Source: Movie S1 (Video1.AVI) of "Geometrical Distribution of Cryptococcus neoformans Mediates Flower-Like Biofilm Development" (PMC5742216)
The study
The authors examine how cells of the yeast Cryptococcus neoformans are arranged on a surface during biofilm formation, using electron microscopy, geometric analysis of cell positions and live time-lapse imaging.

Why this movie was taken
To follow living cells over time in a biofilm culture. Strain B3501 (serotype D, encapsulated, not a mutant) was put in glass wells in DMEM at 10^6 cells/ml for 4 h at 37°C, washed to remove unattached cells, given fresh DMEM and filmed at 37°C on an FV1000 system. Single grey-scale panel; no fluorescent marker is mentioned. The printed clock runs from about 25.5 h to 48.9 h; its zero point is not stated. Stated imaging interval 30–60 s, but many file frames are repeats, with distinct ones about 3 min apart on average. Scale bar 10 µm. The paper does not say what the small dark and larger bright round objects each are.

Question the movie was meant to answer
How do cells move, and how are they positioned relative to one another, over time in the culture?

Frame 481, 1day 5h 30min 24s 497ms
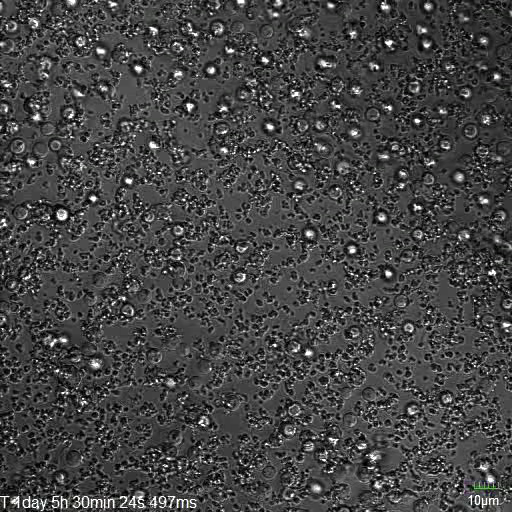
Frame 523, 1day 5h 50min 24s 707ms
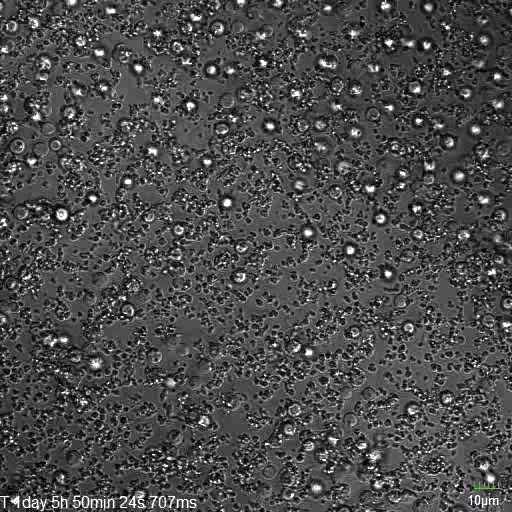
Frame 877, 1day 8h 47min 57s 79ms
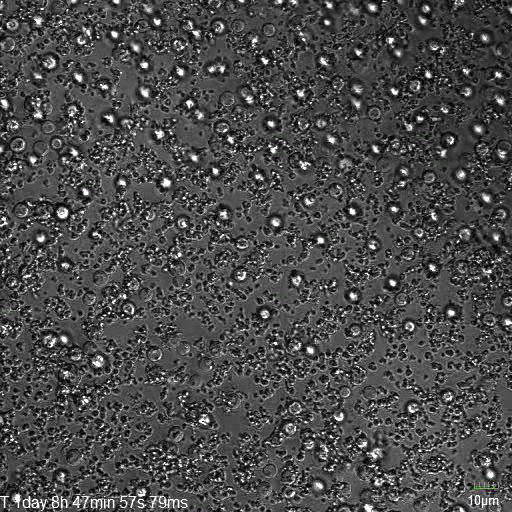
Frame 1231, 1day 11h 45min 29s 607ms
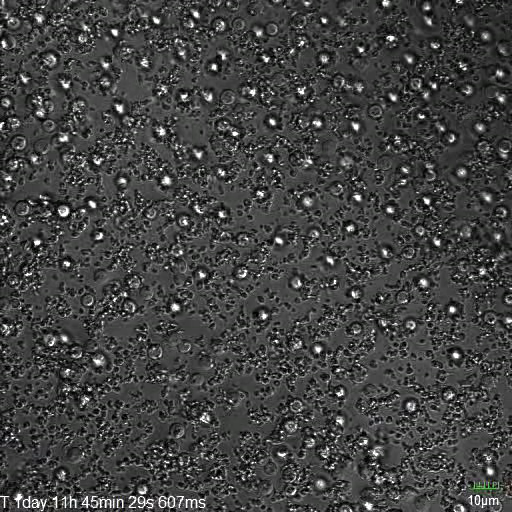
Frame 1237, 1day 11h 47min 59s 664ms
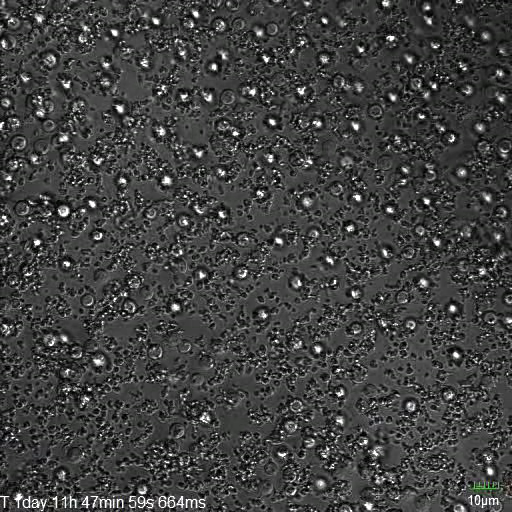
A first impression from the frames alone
Refractile cells keep a short-range exclusion zone of about 15 µm while still mobile. Seen: newcomers stand about 17-25 µm apart instead of clumping. The earlier measurement gave a mean nearest neighbour of 15-17 µm against 12-14 µm for random placement, with few pairs below 10 µm. Travelling files show similar spacing, so the spacing is not only a property of anchoring sites. Known: capsules in DMEM can make up about half of total diameter in other strains (PMC4791529). Inference: unseen capsules or a soft matrix coat set a minimum distance, so the arrangement would be a soft-sphere packing and not adhesive clustering.

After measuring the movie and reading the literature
Moving yeast cells keep apart from each other
In one film of Cryptococcus yeast drifting over a surface, two moving cells rarely came closer than about 14 micrometres (21 of 295 neighbouring pairs), although moving cells passed closer to stationary ones more often; the authors had already described the regular spacing in words, and its cause is untested.

The cause cannot be tested here. A capsule label, an acapsular strain filmed alike and a change of capsule size are all missing, and one measurement goes against a simple coat: moving cells came within 11 um of cells that had travelled and then settled in 33 of 229 neighbouring pairs.

The spacing itself is real. Bright cells enter from the top and glide slowly over a carpet of small dark bodies. Their mean nearest-neighbour distance is 13.7 um, against 9.9 um for random points with the same density gradient, and 20 of 20 hourly frames beat all their random draws. Pasted-in cells are found separately down to about 4-5 um.

It is clearest between moving cells. Of 295 moving pairs that came within 30 um, 7 came under 11 um and 21 under 14 um; most commonly the closest approach was 14-17 um (94 pairs). Pair correlation is 0.00-0.05 below 11 um and 3.0 at 17-20 um. Movers one to three hours apart do occupy positions within 5 um of each other (134-144 pairs), simultaneous ones never (0). Fixed lanes or sites therefore do not explain the movers' spacing.

The first reader's wider claim needs narrowing. Doublets exist. Movers approach settled cells more closely than they approach each other: 50 of 485 other settled bright cells and 49 of 246 founder pairs were under 11 um, and the correlation with settled travellers has no peak. Settled travellers nevertheless keep the zone among themselves. Most movement is over by about 35 h. Hexagonal order is weak at most.

An invisible coat remains the simplest single cause, at about 45%. It would have to be 4-6 um thick and compressible. DMEM capsules in other strains reach 49-61% of total size, a little below what is needed, and capsule mutants clump in the SEM. No coat is seen, small bodies stay within the zone, and my estimate from the 4 h SEM is only about 6 um spacing. A gel raft carrying cells together, or avoidance through flow or chemistry, would explain the mover-mover bias better but are equally untested.

The source paper already describes the regular distance, an effective repulsion beyond the Debye length, possible excluded volume and capsule dependence. Left as new are a number, a control against shared paths, and the difference between moving and settled neighbours, all from one movie. The main finding is thus in the source paper.

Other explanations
1. Moving raft or shared gel that carries cells at spacing set elsewhere, about 25%. For: common direction (mean cosine 0.77 at 14-20 um, 0.69 at 80-160 um); spacing kept among movers but not clearly towards settled cells. Untested: whether relative positions stay fixed along tracks.

2. Hydrodynamic or chemical avoidance among movers, about 20%. For: strongest among movers. Against: settled travellers keep the spacing among themselves after stopping.

3. Fixed landing sites or lanes as the cause of mover spacing, under 5%. Against: movers at different times do occupy close positions.

4. Detection artefact, under 3%. Against: paste-in, density-matched and time-shifted nulls, and the same detector finds close mover-settled pairs.

5. Direct charge repulsion, about 3%. The paper notes that the distance far exceeds the Debye length and that zeta potentials of the two strains differ little.

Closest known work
PMC5742216 (source, opened, passages read): same movie, regular distance, effective repulsion and excluded volume. Left as new: the distance, the time-shift control, and the finding that the zone is clear among movers but not towards settled cells.

PMC4791529 (opened, passages): DMEM capsules 49-61% of total size in two other strains; no spacing.

PMC6779390 (opened, passages): capsule growth rate and rearrangement; no spacing.

PMC4478440 (opened, passages): capsule elasticity; no cell spacing.

PMC8942833 (opened, passages): capsule regrowth and density; no spacing.

PMC6222054 (opened, passages): capsule size and buoyancy; no spacing.

PMC6478838 (abstract opening only): C. gattii biofilm monolayer.

Seven searches gave no other report of regular spacing in moving Cryptococcus.

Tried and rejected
My first draft read the mover-founder difference as unequal coat sizes. Dropped: movers also approach settled travellers, which should be the same kind of cell.

Time-shifting stationary targets is not a valid test (a still cell has the same position later, so the ratio is near 1 by construction: founders 0.99-1.25); for settled cells I rely on the density null of a check and on distinct pair counts.

Hexagonal order psi6 for refractile cells: -0.02 to 0.09 in sampled frames against random about -0.035 +/- 0.04; weak at most.

'Weak settled objects' dropped because they include clumps of small bodies. Founder-founder correlation uninformative (14 objects). Small-body clearance test: slight decrease only. First detector run timed out, rerun in a check. The paper text was opened before tracking was finished.

